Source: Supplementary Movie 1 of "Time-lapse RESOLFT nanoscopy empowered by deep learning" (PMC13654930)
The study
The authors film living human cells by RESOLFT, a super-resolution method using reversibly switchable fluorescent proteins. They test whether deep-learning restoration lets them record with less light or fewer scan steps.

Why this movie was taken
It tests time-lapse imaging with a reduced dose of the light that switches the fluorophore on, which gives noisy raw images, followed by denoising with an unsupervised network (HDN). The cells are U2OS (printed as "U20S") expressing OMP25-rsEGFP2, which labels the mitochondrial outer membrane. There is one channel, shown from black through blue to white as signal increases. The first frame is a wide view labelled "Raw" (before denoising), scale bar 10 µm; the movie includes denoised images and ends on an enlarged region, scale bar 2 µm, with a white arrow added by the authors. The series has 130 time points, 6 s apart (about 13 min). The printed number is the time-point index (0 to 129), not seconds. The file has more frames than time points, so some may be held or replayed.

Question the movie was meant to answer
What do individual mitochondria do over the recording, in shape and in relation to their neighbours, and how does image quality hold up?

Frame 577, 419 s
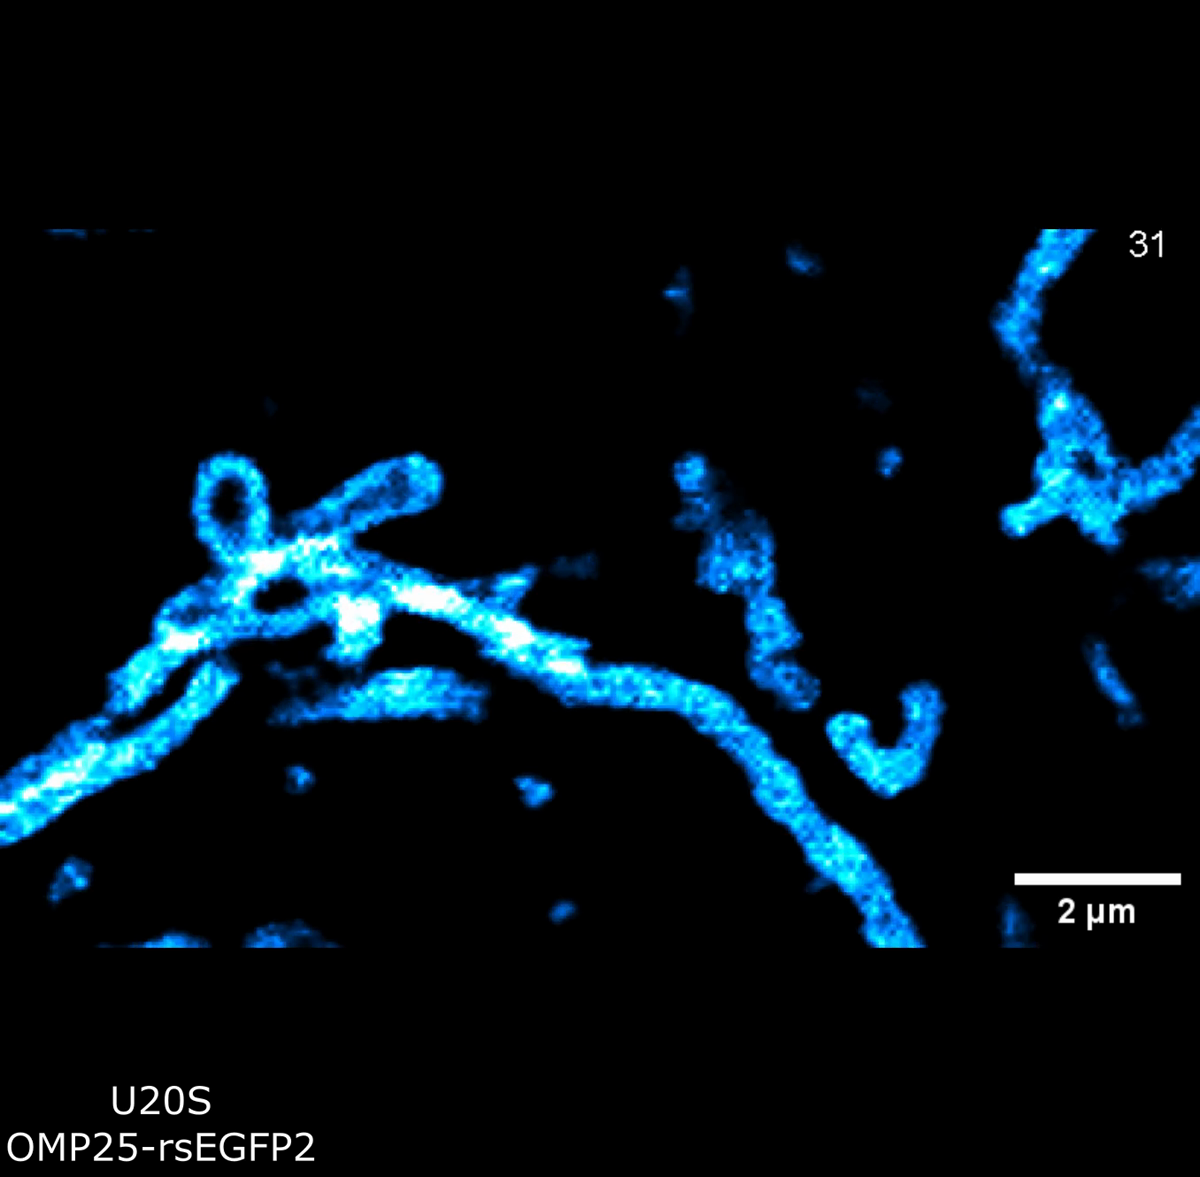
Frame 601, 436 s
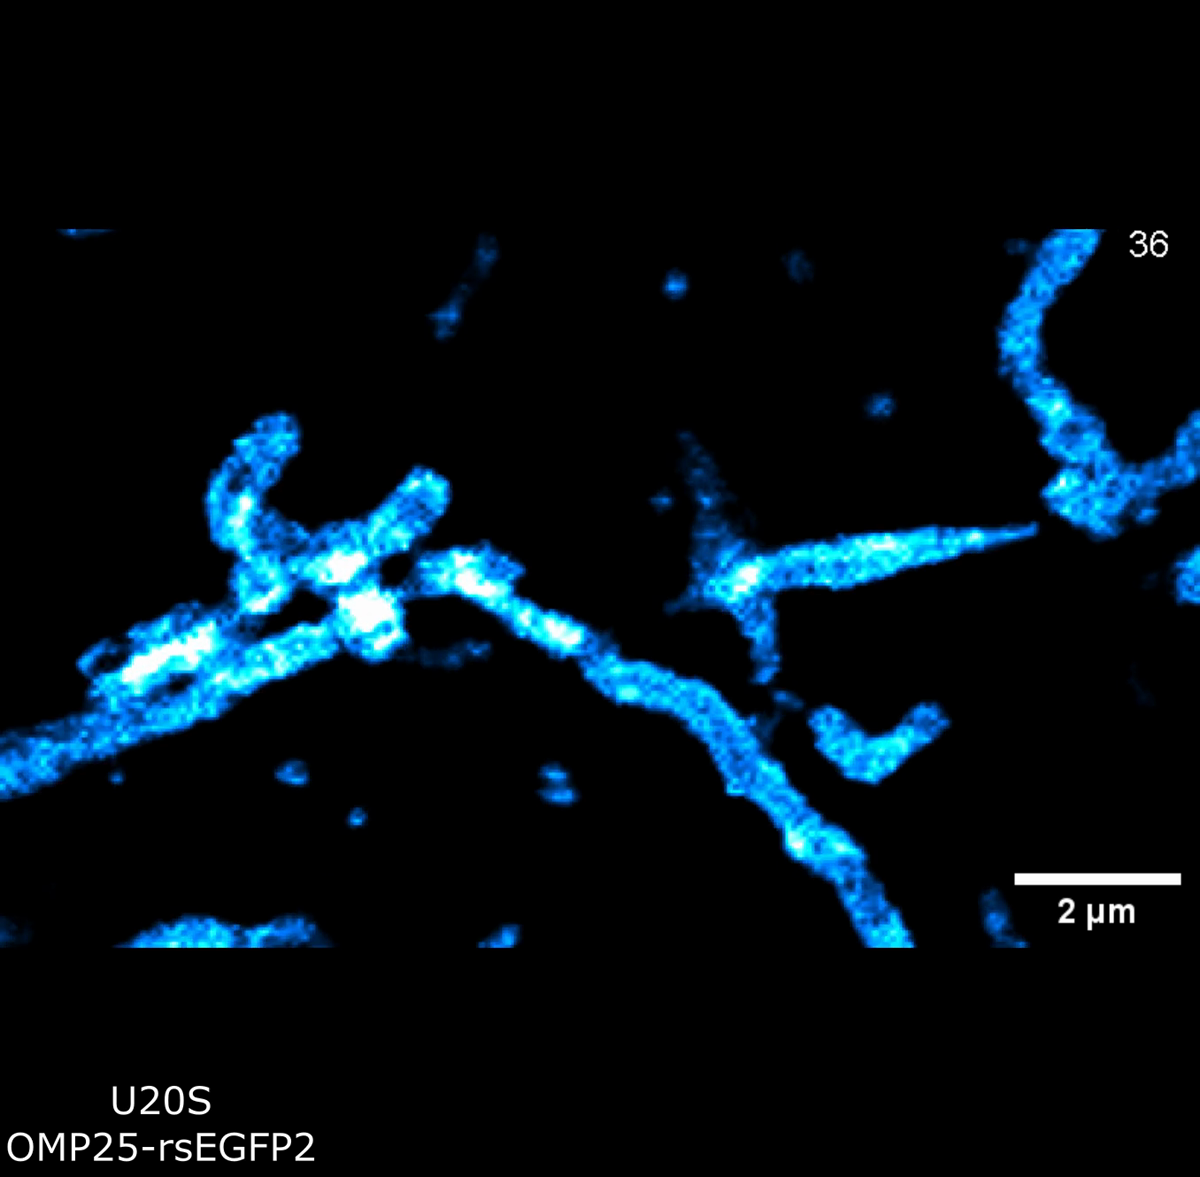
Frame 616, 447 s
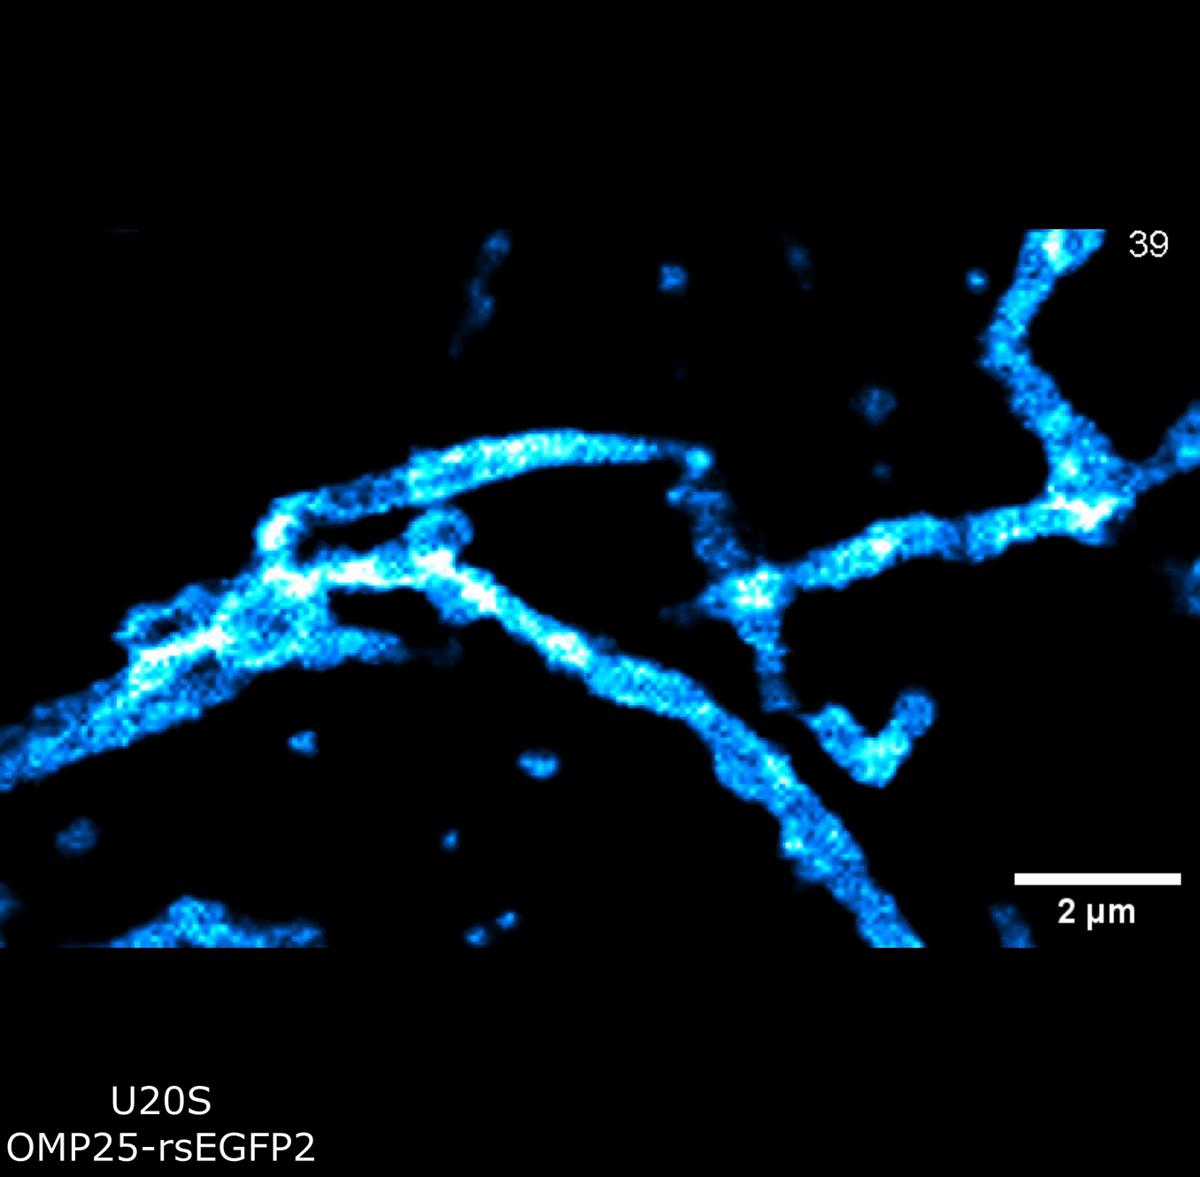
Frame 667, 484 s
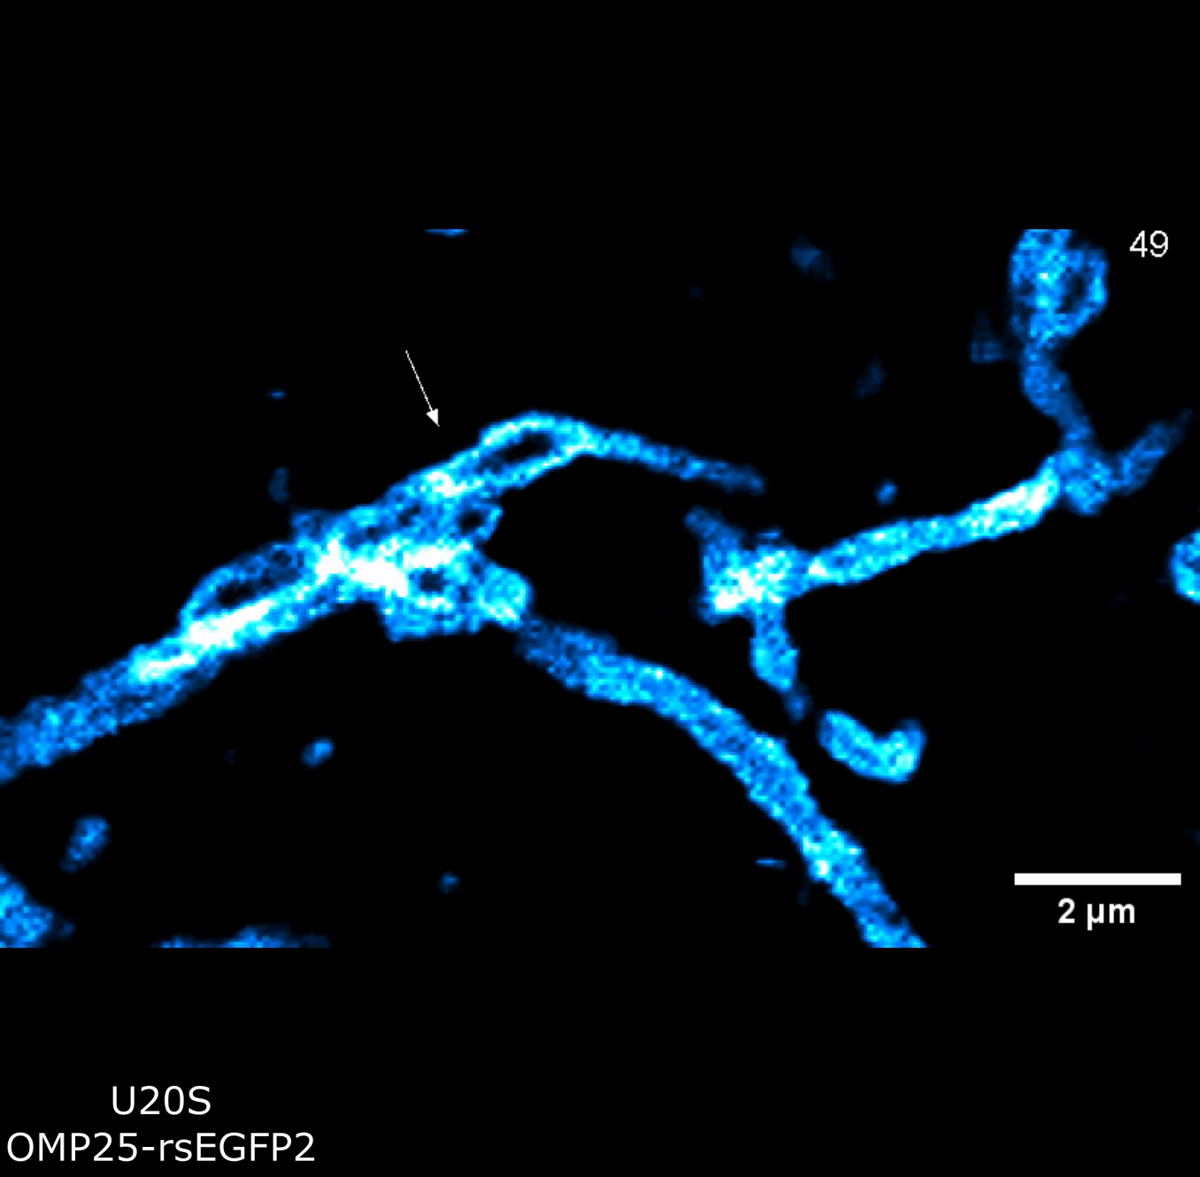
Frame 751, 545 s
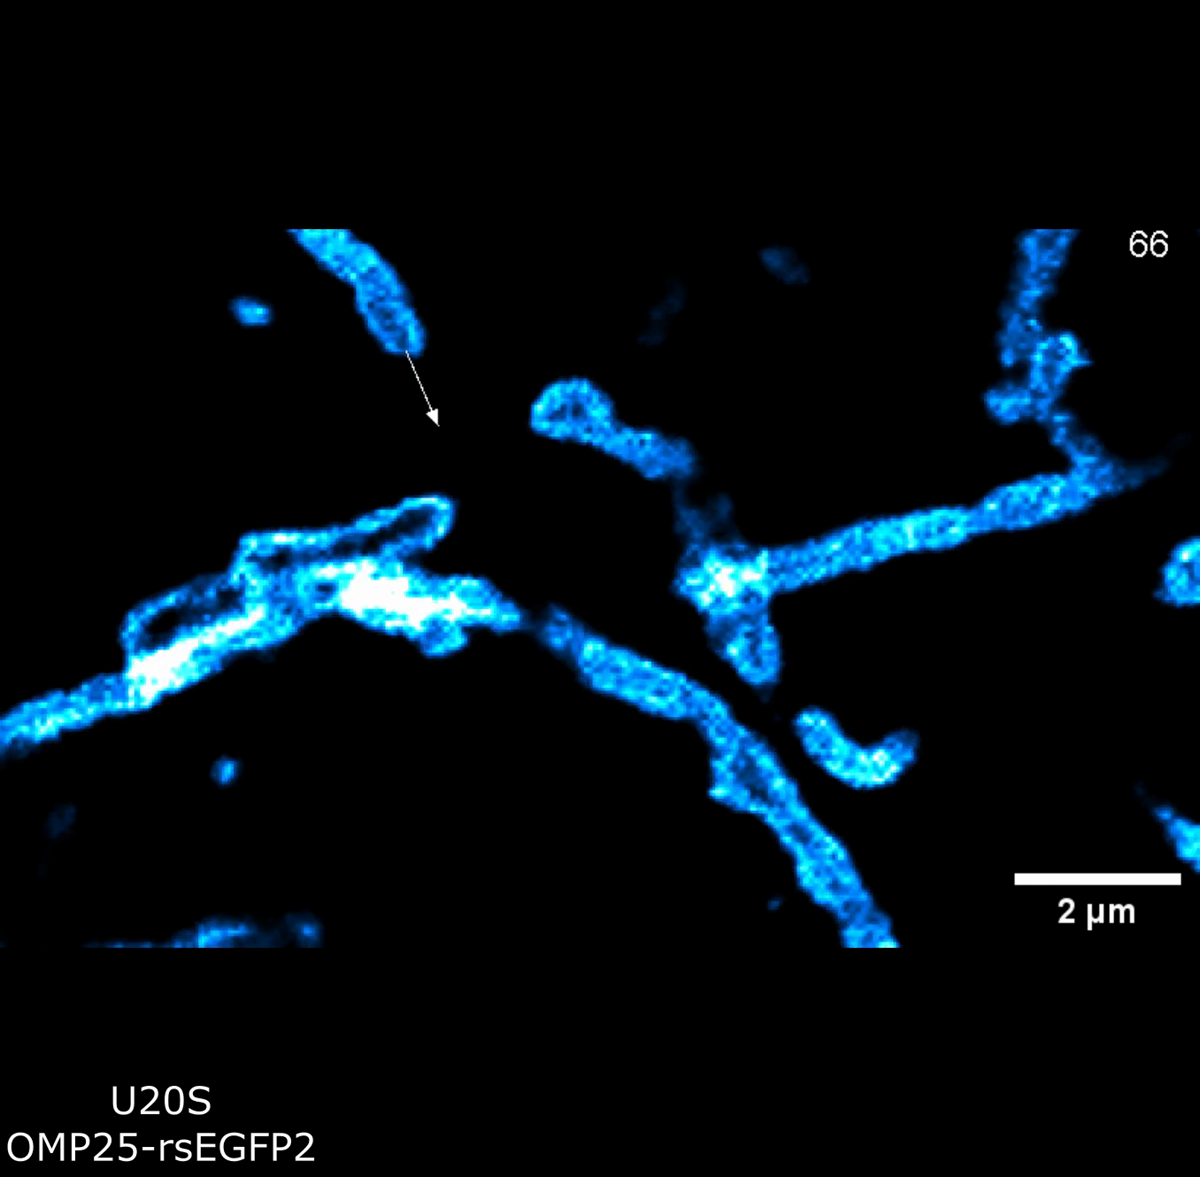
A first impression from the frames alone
A branch is drawn from the side of a rod while the rod itself dims. Seen: at 31 the rod is a single unbranched body. At 36 a bright tapering process leaves near its middle, while the rod's upper and lower parts have become faint threads. By 37-39 the process is a full bridge and a three-way junction is present, which persists as a branched mitochondrion. Inference: a lateral pull can make a branch without fusion of a third tubule, with membrane and contents drawn from the parent rod. The parent's loss and the process's gain at the same time make simple entry into focus less likely, though rotation of the whole organelle would also do it. Known: motor-driven dynamic tubulation occurs in mammalian cells. The reciprocal dimming and the side origin are not addressed in the notes.

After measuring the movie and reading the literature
Sudden mitochondrial bridge, but rod did not supply it
In the one event seen, a bright side arm grows from a dim mitochondrion to its neighbour in about 12 to 18 seconds, but the visible signal of rod plus arm roughly triples, so the visible rod cannot have supplied most of the arm.

What could not be tested comes first. The movie has no depth data, no motor or microtubule label, and no raw crop after point 30, so the cause of this event is inferred. It is one event.

A dim mitochondrial rod lies above a small U-shaped mitochondrion and left of a brighter star-shaped one. Between points 34 and 37 a bright arm leaves the rod near its middle and reaches the star. The tip covers about 2.2 um in one 6 s interval. The bridge breaks near 80, leaving a hub with arms to the end. The first reader was right about the arm, its side origin and the branched result.

The proposed mechanism needs the arm's gain to match the rod's loss. It does not, in 0 of 1 event. Rod plus arm fell 36% before any arm existed, then tripled from 34 to 36 and stayed high. The rod's ends lost at most a quarter of what the arm gained, and recovered by 40 with the arm in place, perhaps helped by a neighbour touching the rod's top from 39. Away from the event, 0 of 3321 overlapping boxes rose as much. Denoising hides about 10% of the rod at most, judged at point 30. This meets the first reader's own criterion for refutation.

One measurement goes the other way. From 34 to 36 the rest of the crop loses about as much as the event gains, so the crop is flat. The losses are spread over the left bundle, lower mitochondrion, star and U-shaped neighbour, and by 40 they have mostly recovered while the arm has not shrunk. Lasting transfer from these neighbours is therefore unlikely but not excluded.

In Supplementary Movie 4, one comparable process grows with a local total constant to about 3%, so the method can find a conserved case.

The likeliest account is membrane entering the thin section: a hidden part of the same organelle extending, or a separate tubule sliding across. A faint strand opposite the arm at 35, and a thread that vanishes as the arm appears, favour the second, but their heights do not match. The two cannot be separated here. Pointed tips at 36-37 are probably motion smear of the kind shown in Movie 3.

Fig. S6b shows the formed bridge and its break, not its formation; Fig. S15 shows brief protrusions only. Side-origin tubulation by KIF5B is published (PMC7478960), as are force-drawn tubules in U2OS (PMC10998583) and false branch points by overlay (PMC3486901). The event is an ordinary case of known behaviour, and nothing new is established.

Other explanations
1. Separate tubule crossing the rod, fused or not (about 33%). For: at 35 a faint strand lies on the rod's left side in line with the process; signal there is 0-20 in HDN at 30-34, 221 at 35, 59 at 36, leaving a stub. A faint thread pointing at the rod is seen from 30 to 34 and gone at 35. Against: thread and strand differ in height, so identity is unproven; hub and arms stay together to 126.
2. Drawn from the visible rod with conserved content, as proposed (about 8%). For: arms thinnest at 36; one Movie 4 event shows near-conserved transfer. Against: gain exceeds loss at least 4-fold; arms recover.
3. Fed by visible neighbours (about 10%). Star: sends transient processes earlier and falls 6383 to 5109 over 34-36, but at 36 the process is joined to the rod with a gap at the star, and rod + star rises 8943 to 12775. Lower mitochondrion: thin threads reach towards it from the rod's lower end at 34-37 and its left part loses about 1000 over 34-36, but 1000 is a quarter of the process gain and no thick connection is visible.
4. Scan-motion or HDN artefact as main cause (about 7%). For: pointed tips and combs at 36-37 resemble Movie 3's circled artefacts. Against: the bridge persists for dozens of points and is in Fig. S6b.

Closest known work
Nearest: PMC7478960 (opened at passages): dynamic tubulation, tubules "rapidly extending from the tip or side of mitochondria", driven by KIF5B on microtubules, with later fusion. Same: side origin, fast extension, joining a neighbour. Differs: motor, ER and nucleoid labels; no membrane balance in the passages read.
PMC10998583 (opened at passages): thin tubules protrude under kinesin force and break or retract, also in U2OS and with Omp25. Differs: tail fission, not a lasting branch.
PMC3486901 (opened at passages): three-way branch points attributed to tip-to-side fusion; warns of false branch points from overlaid organelles. Differs: modelling and static network analysis.
Left as new: nothing established. The proposed reciprocal transfer, which would have been the new part, fails in this event.

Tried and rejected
Conserved transfer from the visible rod: failed on three assumed colour scales. HDN suppression: about 10% at most at point 30. Global rescaling: not consistent with the mixed changes, since some regions fall while others stay level. Star as source: loss too small.
First random-box control included the event (99.9th percentile 3.09), so it was replaced by one excluding it: 0 of 3321 at 2.6x or more.
Second extension in the same movie (loop, Fig. S6c): its region rises from 9661 to 12801 over 36-38 while the adjacent bundle falls and then stays level, so signal in this plane is not conserved there either on a simple region sum; sources overlap and the test is not decisive.
Movie 4 comparison: process grows 195 to about 1800 while the lower tubule and origin spot fall from about 6000 to 4775; local total changes about 3% in the full box and within about 3% in two smaller boxes (arrow frames 443 and 549 excluded). That tubule also moves and sheds a vesicle, so donor identity is inferred. It shows the measure can return a near-constant total.

